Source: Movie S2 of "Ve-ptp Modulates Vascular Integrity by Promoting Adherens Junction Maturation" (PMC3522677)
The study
The authors use zebrafish embryos to ask what Ve-ptp, a transmembrane tyrosine phosphatase of endothelial cells, does in blood vessels. They inject morpholinos (antisense oligos) against ve-ptp at the 1-2 cell stage and examine the vessels and circulation of the living embryos.

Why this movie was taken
It shows a living embryo at 2 days post fertilization injected with MOb, a splice-blocking morpholino on the intron 11/exon 12 boundary, meant to alter part of the extracellular domain and not the catalytic domain. A companion movie shows a control embryo injected with a standard morpholino. Only the caudal region is shown, in a single panel, anterior to the left. The view appears to be transmitted light with no fluorescent marker; colour is the natural colour of the tissue. The main axial vessels, including the caudal vein plexus, lie in this region. Embryos were raised in PTU to prevent pigmentation and anaesthetised with tricaine for observation. The strain, frame interval and scale are not given for this movie.

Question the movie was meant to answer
What are the blood flow and the blood cells like in the tail vessels of an embryo injected with this morpholino?

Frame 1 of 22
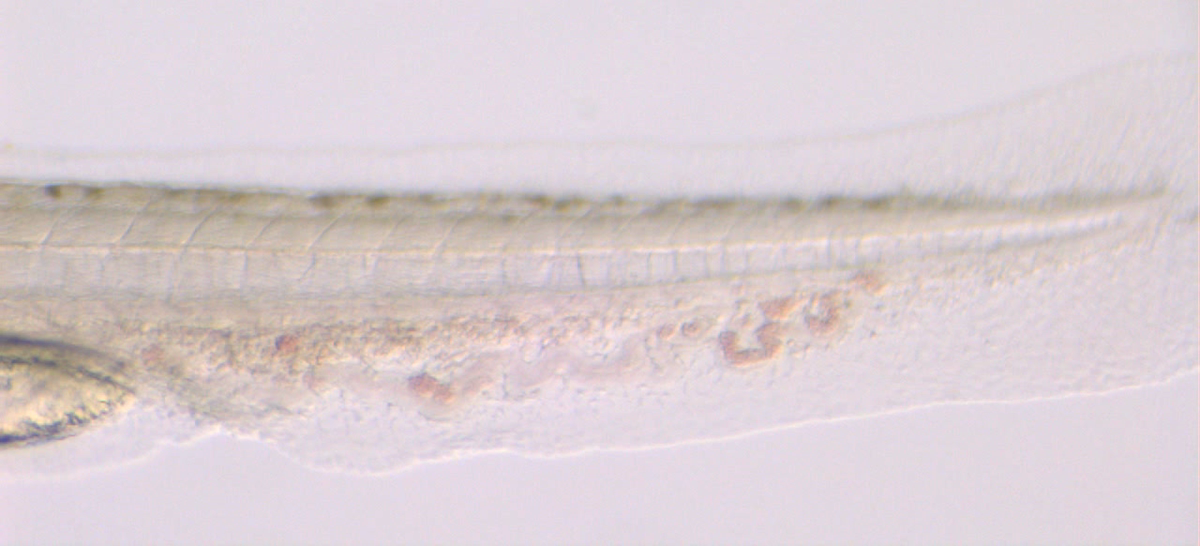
The tail of this 2-day embryo holds a simple vascular loop. Normally the heart drives blood tailward through the caudal artery, just beneath the notochord, and red cells turn near the tail tip and return through the caudal vein plexus, a honeycomb of venous channels that also becomes a niche for blood stem cells. Endothelial cells line these vessels. In mouse work, VE-PTP restrains Tie2 and VEGFR2 signalling and supports VE-cadherin adhesion, so disturbing its extracellular part could alter vessel remodelling, junctions or flow. The movie asks how blood behaves after MOb injection.

The trunk axis looks well formed, with a straight notochord and regularly spaced somite boundaries, so the embryo is not grossly misshapen. Haemoglobin supplies the contrast that reveals the red cells, and they are unevenly spread: they gather in discrete clumps below the notochord, from just behind the yolk extension to the posterior plexus, with paler stretches between. The hooked outline of the posterior clumps suggests cells packed inside winding plexus channels, though leakage into tissue cannot be excluded. This pattern probably reflects slow or stalled blood, but a single frame cannot show flow; whether the clumps hold their places in later frames will test that.

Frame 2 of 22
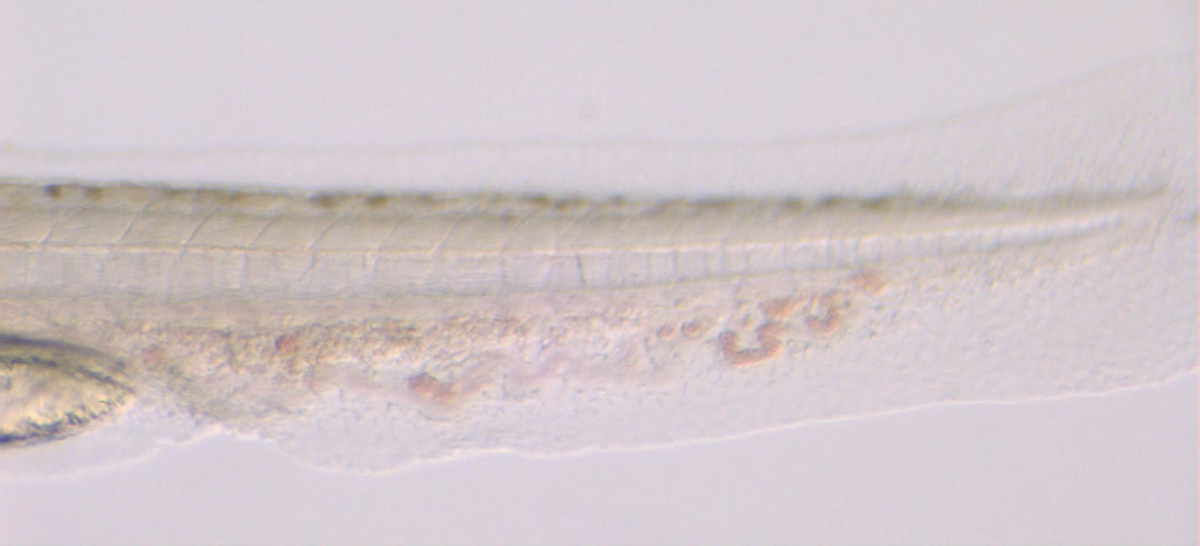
Blood is moving through the tail even though many red cells are not. A winding ventral channel runs below the somites from the posterior plexus, past the low mid-plexus cluster, toward the yolk extension. Its faint haemoglobin streaks are rearranged from one frame to the next, while the notochord and the fin keep their texture. The whole image changes slightly in brightness here, but a brightness change would not reshuffle streaks along one lumen, so red cells blurred in a flowing stream are the likeliest source. The heart is therefore still driving some circulation.

The hooked posterior clumps, the low mid-plexus cluster and the small groups behind the yolk extension keep their places and outlines. Blood is thus held in pockets beside an open venous route. Those cells could be stuck to the wall, caught in poorly connected plexus channels, stuck to one another, or outside the vessels. The tail alone cannot separate these, and nothing yet ties the pooling to a particular endothelial defect.

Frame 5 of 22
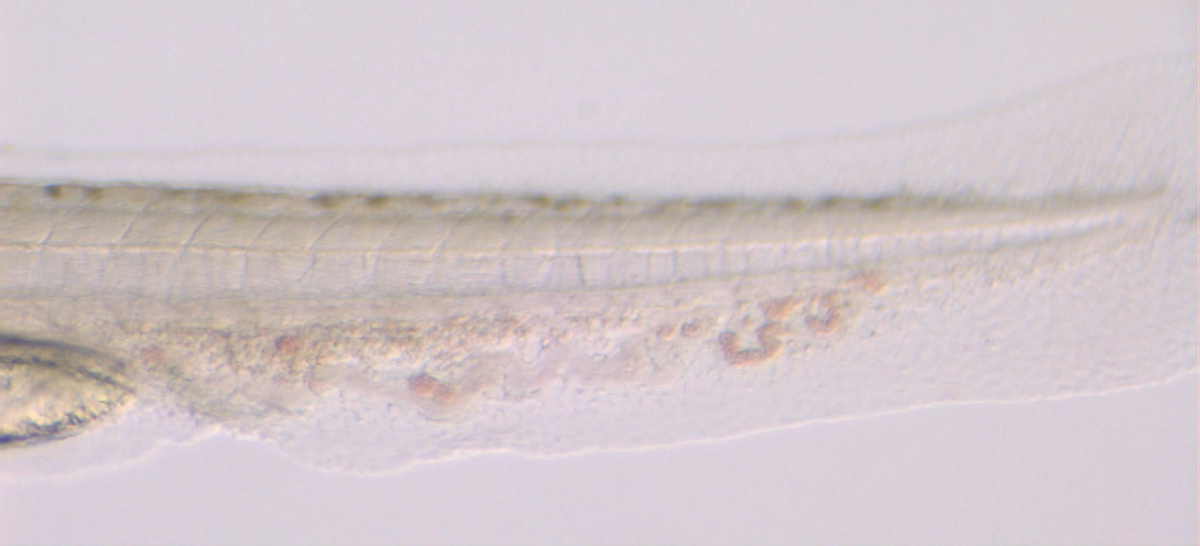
The tail carries blood around a loop while a second population of red cells stays still. Along the ventral venous channel, streaks of haemoglobin are replaced in every frame, far more than in the neighbouring fin or notochord. They follow the same curves between tissue pillars each time, as expected of cells blurred by the exposure in a fixed lumen. The tint behind the low mid-plexus cluster also deepens slightly by the end, so the number of cells in the stream probably varies.

A band just beneath the notochord, where the caudal artery runs, shows weaker lengthwise streaks that also change. Arterial supply is therefore probably present, although no single cell resolves there.

The hooked posterior clumps, the paired cells ahead of them and the low cluster keep their outlines. Their stillness is local and does not mean circulatory arrest, which makes side pockets, adhesion or leakage likelier than a stopped heart. None of these is yet distinguished.

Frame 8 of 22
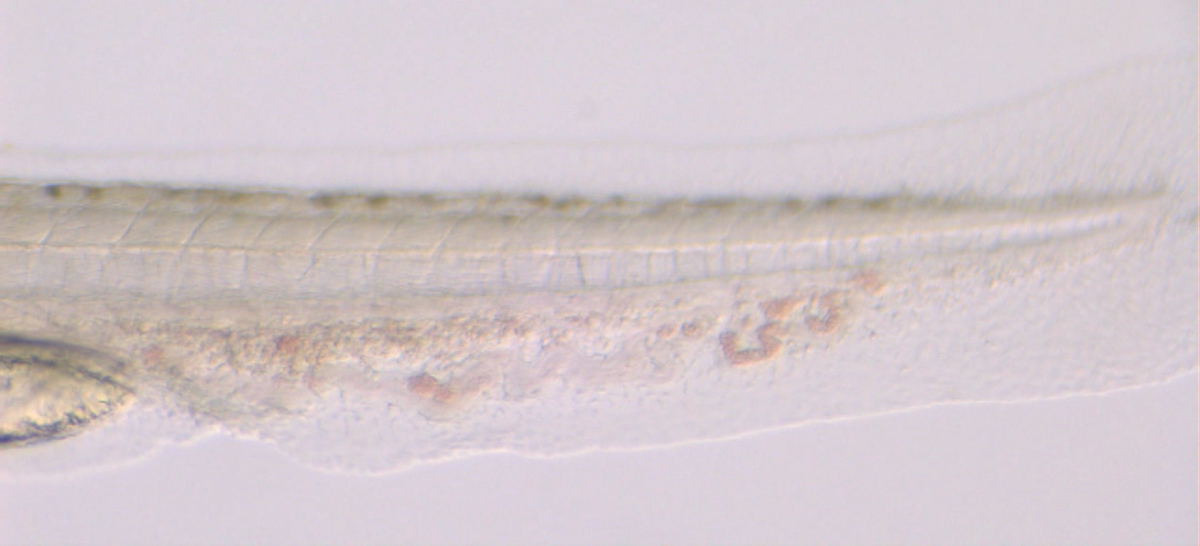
Blood keeps moving through the ventral venous channel while the trapped red cells stay in place beside it. The streaks in the channel are replaced in every frame, and its haemoglobin tint falls only slightly from its recent level without clearing. This is a continuing stream whose cell content varies a little. The direction cannot be read here, and without a frame interval the variation cannot be matched to a heartbeat.

The moving path is not confined to the mid-plexus. It also runs along the outer, ventral edge of the large hooked clump, where the signal keeps changing while the core of the clump does not. Flowing blood is therefore in close contact with the stationary cells, or passes just above or below them. The weaker streaks beneath the notochord also continue to change, which fits supply through the caudal artery.

The low mid-plexus cluster likewise stays put with moving streaks on both sides. If that blood shares its lumen, its cells are probably adherent or in a side pocket; they could also lie outside it.

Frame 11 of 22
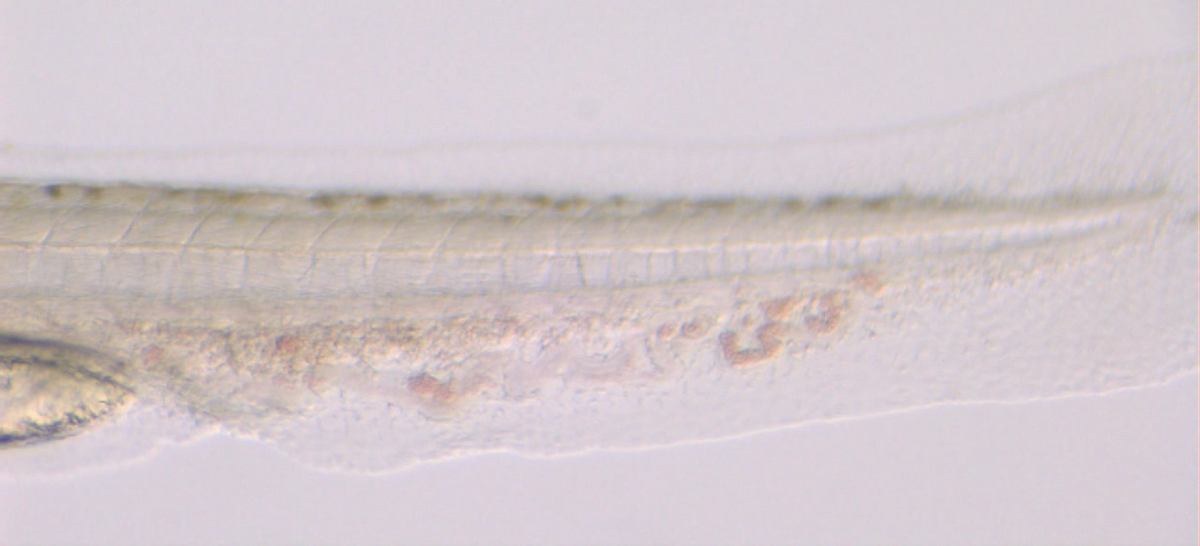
The venous stream continues through this interval, though its streaks change less than before. The channel never becomes still: its faint haemoglobin texture is rearranged in each frame, and curved streaks become clearer in its posterior part by the end. The overall tint changes little, so this looks like a modest variation in how cells are spread through a continuous stream, and blood need not arrive in separate batches.

The low cluster and the hooked posterior clumps keep their outlines, so the flow beside them is not dislodging them. Blood tends to take the connected path of least resistance, so poorly connected plexus loops could fill with cells and then stagnate; adhesion or leakage would look the same here. Between the artery and the ventral channel, many small rounded cells flicker in place without travelling, perhaps nudged by the nearby pulse or by slow flow in small plexus meshes. Beneath the notochord, lengthwise streaks still shift, so the artery probably still feeds this loop.

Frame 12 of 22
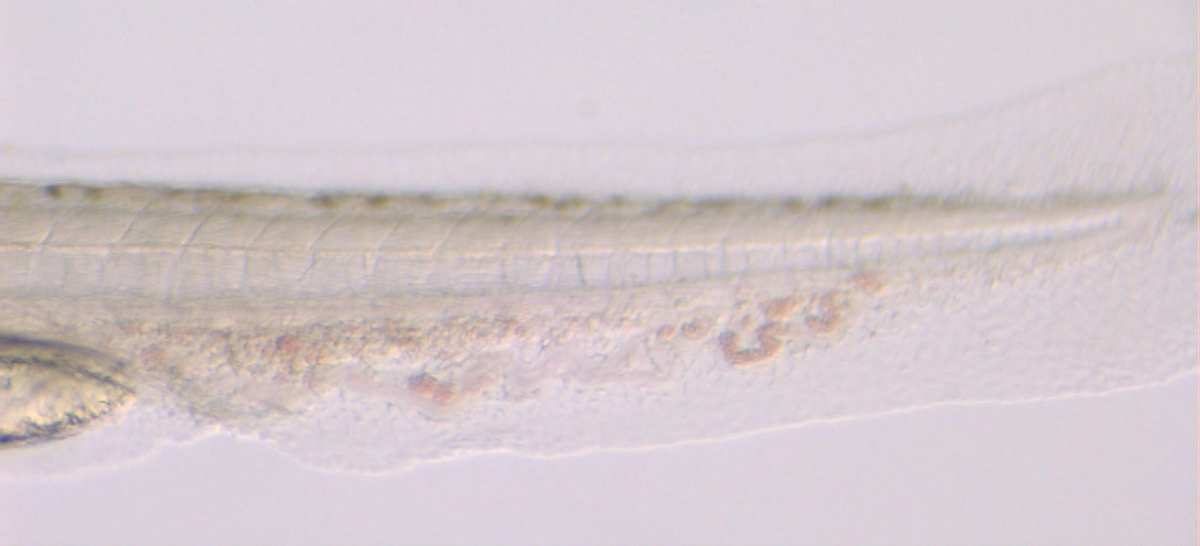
The trapped red cells stay trapped, and blood moves on past them. The curved haemoglobin streaks in the posterior part of the ventral channel are replaced by a different, slightly paler pattern within one frame. The cluster's dense core, the hooked posterior clumps and the rounded groups behind the yolk extension keep their places. A complete change of pattern inside a fixed lumen is what passing cells would leave, but one pair of frames gives no direction here.

Beneath the notochord, faint lengthwise streaks in the caudal artery also change, about twice as much as the notochord above, so arterial blood is probably moving too. The individual cells stay unresolved, perhaps because they pass quickly and are smeared by the exposure.

The static clumps fit poorly perfused plexus pockets, adhesion or leakage equally well, and they do not identify an endothelial cause.

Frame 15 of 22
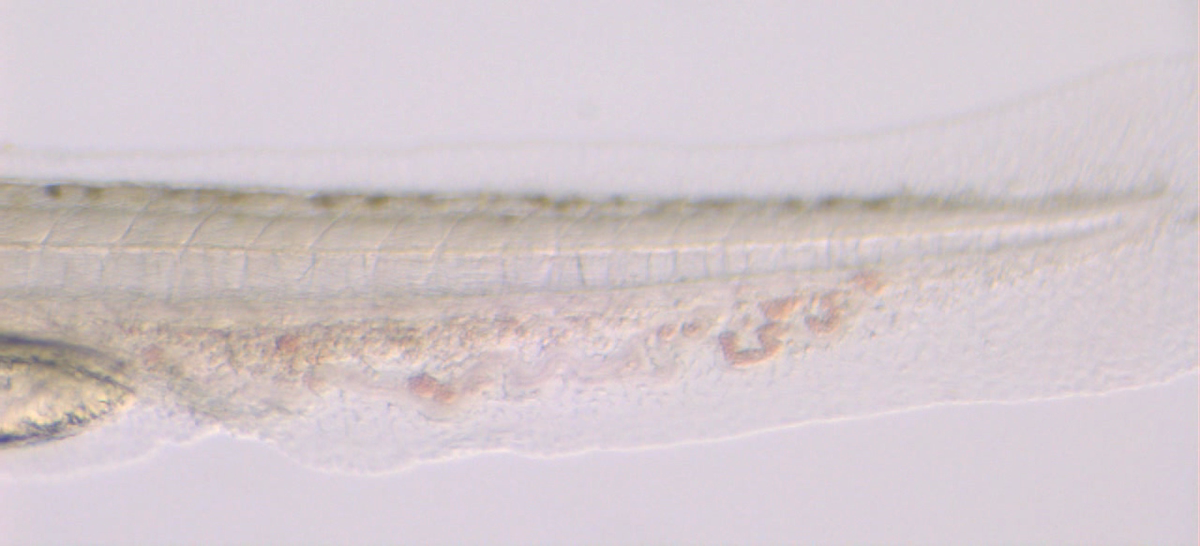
Blood rounds the tail end and returns headward through the vein. Just past the turn from the caudal artery, behind the hooked clumps, a compact dark patch, probably one or a few red cells, shifts headward along the venous channel in consecutive frames. It lies next to the turn first, then further along, and further again by the end. This is the normal direction of venous return, and it shows that the posterior loop is open.

Along the outer edge of the large hooked clump, haemoglobin rises for two frames and drops back, so mobile cells pass beside a core that does not change. In the channel between the low mid-plexus cluster and the paired cells, curved streaks are replaced in each frame and the tint is slightly stronger by the end. They bend around paler tissue, as they would in a winding lumen between the tissue pillars of the plexus.

The low cluster, the paired cells and the hooked clumps are neither dislodged nor visibly enlarged. A perfused route therefore runs past static pockets, although adhesion or leakage could also hold those cells.

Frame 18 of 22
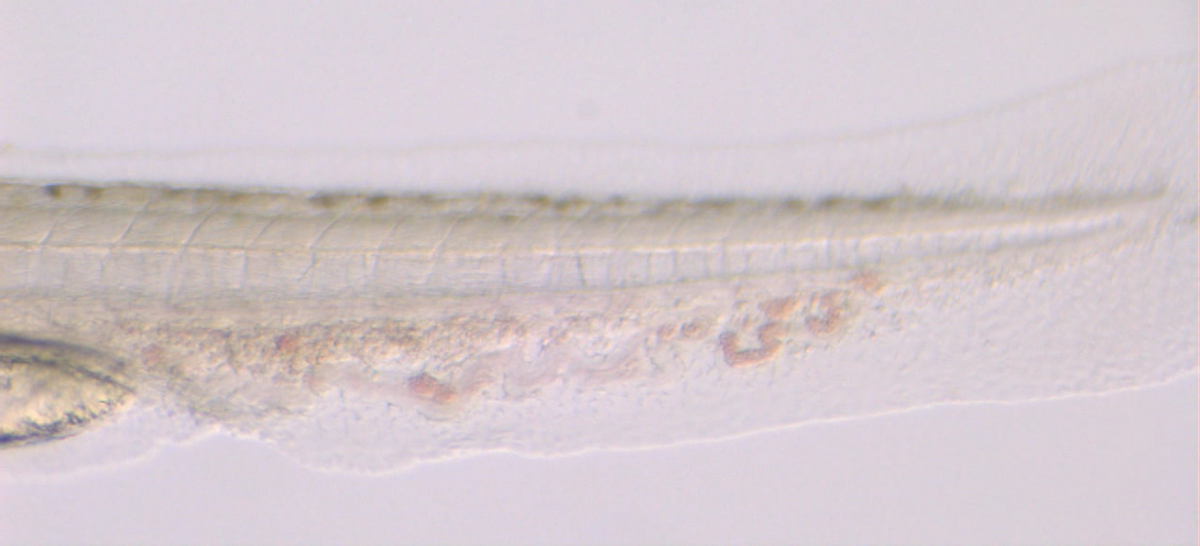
Blood keeps flowing through the whole venous route across this interval, while the trapped red cells remain outside the stream. At the tail turn, another dark patch, probably a few red cells, shifts headward from frame to frame, again as venous return should. Further along, streaks between the low mid-plexus cluster and the paired cells rearrange in every frame along the same winding path, and the tint never clears. A continuous stream of varying cell density fits best. In this broader channel the pattern changes too completely between frames to follow a cell, and speed cannot be given without a frame interval.

The low cluster, the paired cells and the hooked posterior clumps show no clear exchange with this stream, neither shrinking nor gaining cells. The plexus thus seems functionally divided into a perfused route and static pockets, which argues against circulatory arrest. Faint changing streaks beneath the notochord fit arterial supply. Whether closed loops, adhesion or leakage holds the static cells remains open.

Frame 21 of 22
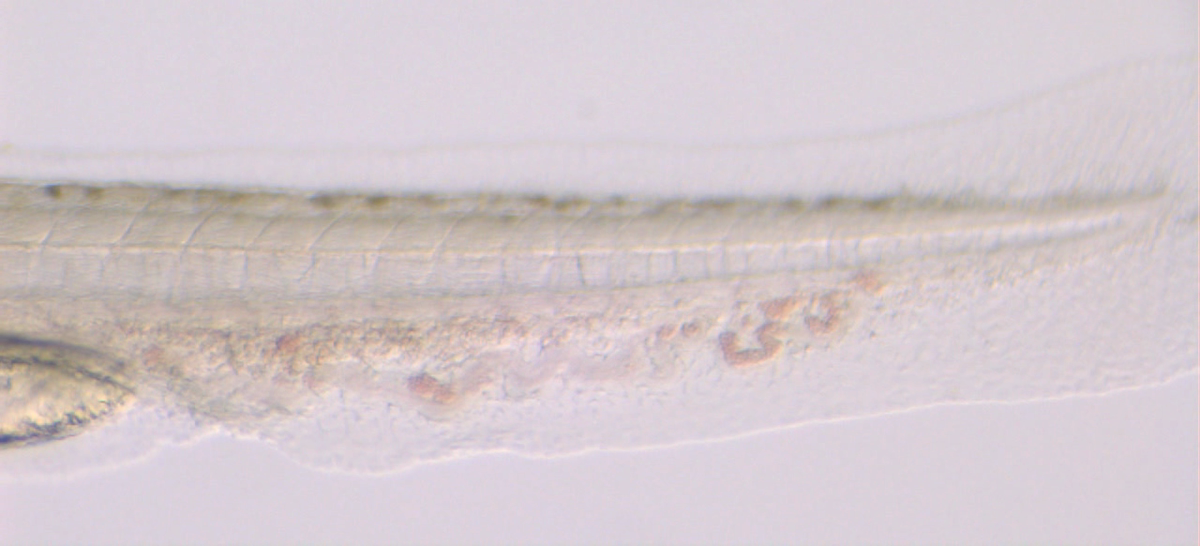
The winding venous channel still carries moving red cells past the trapped ones. At the tail turn, dark patches, probably one or a few cells each, again step headward: one moves further along early in the interval, and a new one enters the turn and follows. In the broader channel ahead of them the haemoglobin tint persists, its streaks are replaced in each frame, and it is only slightly paler by the end. That supports a continuous stream in which the number of cells varies.

Moving streaks also lie on both sides of the low mid-plexus cluster and lead toward the yolk extension. If this is one connected lumen, the cluster is not plugging it; its cells would more likely sit against the wall, in a side pocket or just outside. They keep their outline, as do the hooked posterior clumps. This embryo therefore has through-flow with local stasis, but the movie cannot say whether altered Ve-ptp acts through vessel connections, adhesion or leakage, or whether a weaker heartbeat contributes.

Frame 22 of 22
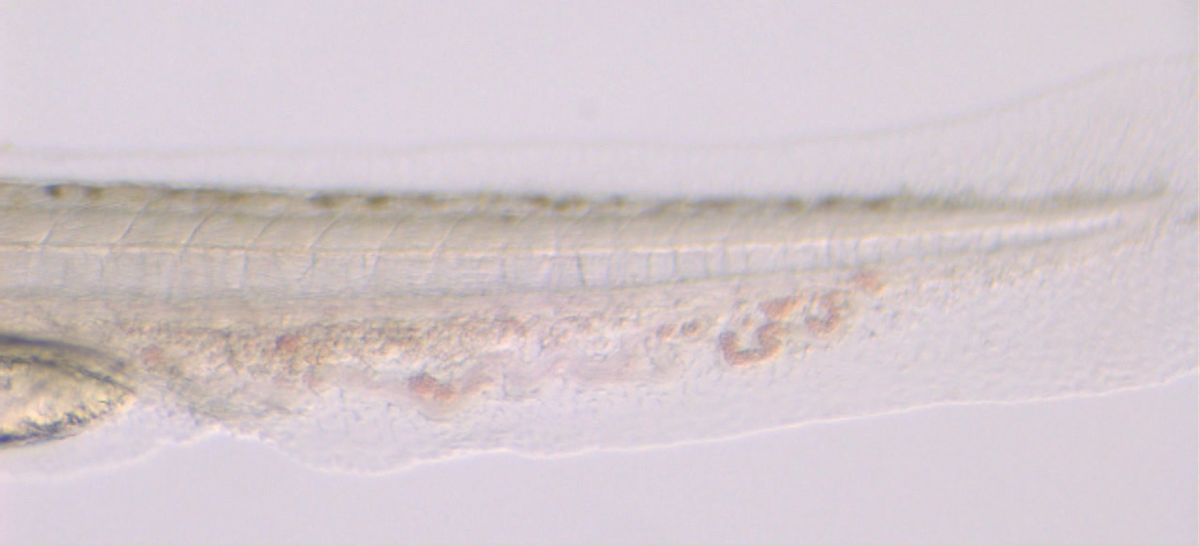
Blood is still circulating through the tail as the movie ends. The haemoglobin streaks in the ventral channel are replaced once more along much of its length, including the edge of the large hooked clump and the stretches on both sides of the low mid-plexus cluster. At the tail turn, the small dark patch lies further headward than one frame before, consistent with venous return. Streaks beneath the notochord also change, so the caudal artery is probably flowing, although its cells do not resolve individually.

The low cluster, the paired cells and the hooked posterior clumps end the movie where they began, so the stasis is local and stable over this recording. In this MOb embryo the arterial and venous loop is therefore open, with red cells held in or beside the plexus along the way. Poor connections, adhesion or leakage remain possible, perhaps with weaker cardiac drive; labelled endothelium and red cells would help separate them.

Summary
In a 2-day embryo, the heart normally drives blood tailward through the caudal artery, and red cells return through the branching, endothelium-lined caudal vein plexus. In this MOb embryo the somites and notochord look well formed and that loop is open. From frame 1 to frame 22, a winding venous channel runs from the tail turn, past the hooked posterior clumps and the low mid-plexus cluster, toward the yolk extension. Its faint haemoglobin streaks are replaced in every frame, about four to five times more than the fin texture changes. The tint varies mildly and never clears, so the stream is continuous. At the tail turn, small dark patches, probably one or a few red cells, step headward in frames 13–15, 16–19 and 20–22, the direction of venous return. Weaker changing streaks beneath the notochord fit flow in the caudal artery. Beside this route, the hooked clumps, the paired cells, the low cluster and small groups behind the yolk extension keep their places throughout. Many red cells are thus held still next to moving blood. Real durations are unknown because no frame interval is given.

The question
The movie answers it largely. Blood circulates: the venous stream is clear in every interval, its direction is readable at the tail turn, and arterial flow is probable. Stationary red cells are equally clear, since the same clumps hold their outlines in frames 1, 5, 12, 18 and 22. In the companion control, two fairly straight streams, artery above and vein below, run close together and no comparable clumps of red cells are seen. Here the venous path meanders and the perfused plexus is deeper. The two movies have different optics and show one embryo each, so the difference in clumps is more secure than any difference in flow strength. Speed is unreadable. The frames cannot show whether the static cells are trapped, adherent or leaked, nor that altered Ve-ptp is the cause. In another morpholino study, ptprb (ve-ptp) knockdown also gave abnormal caudal vein circulation, with slight pericardial oedema (PMC8558974), so a cardiac contribution should be checked.

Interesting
1. The moving stream skirts the outer edge of the large hooked clump, whose core stays still. The clump may fill the slow side of a wide lumen, or a neighbouring channel at another depth. Confidence is high that blood passes beside it and low for which arrangement. Confocal imaging of kdrl:GFP; gata1:DsRed embryos would show whether the static cells share the lumen.

2. The static clumps neither visibly grow nor shed cells despite flow beside them. This suggests closed pockets, firm adhesion or extravasated cells more than an actively growing clot, with low to moderate confidence because the recording may be short. Injected large dextran, and thrombocyte or fibrin labelling, would separate these.

3. The venous return is a meandering path through a plexus roughly 1.4 times as deep, relative to tail length, as in the control. Poor remodelling of the plexus into a straight vein could create both the bends and the stagnant pockets. This is a guess from one embryo of each kind. Plexus width, heart rate, a ve-ptp mutant and rescue with morpholino-resistant mRNA would test whether the cause is endothelial, cardiac or off-target.

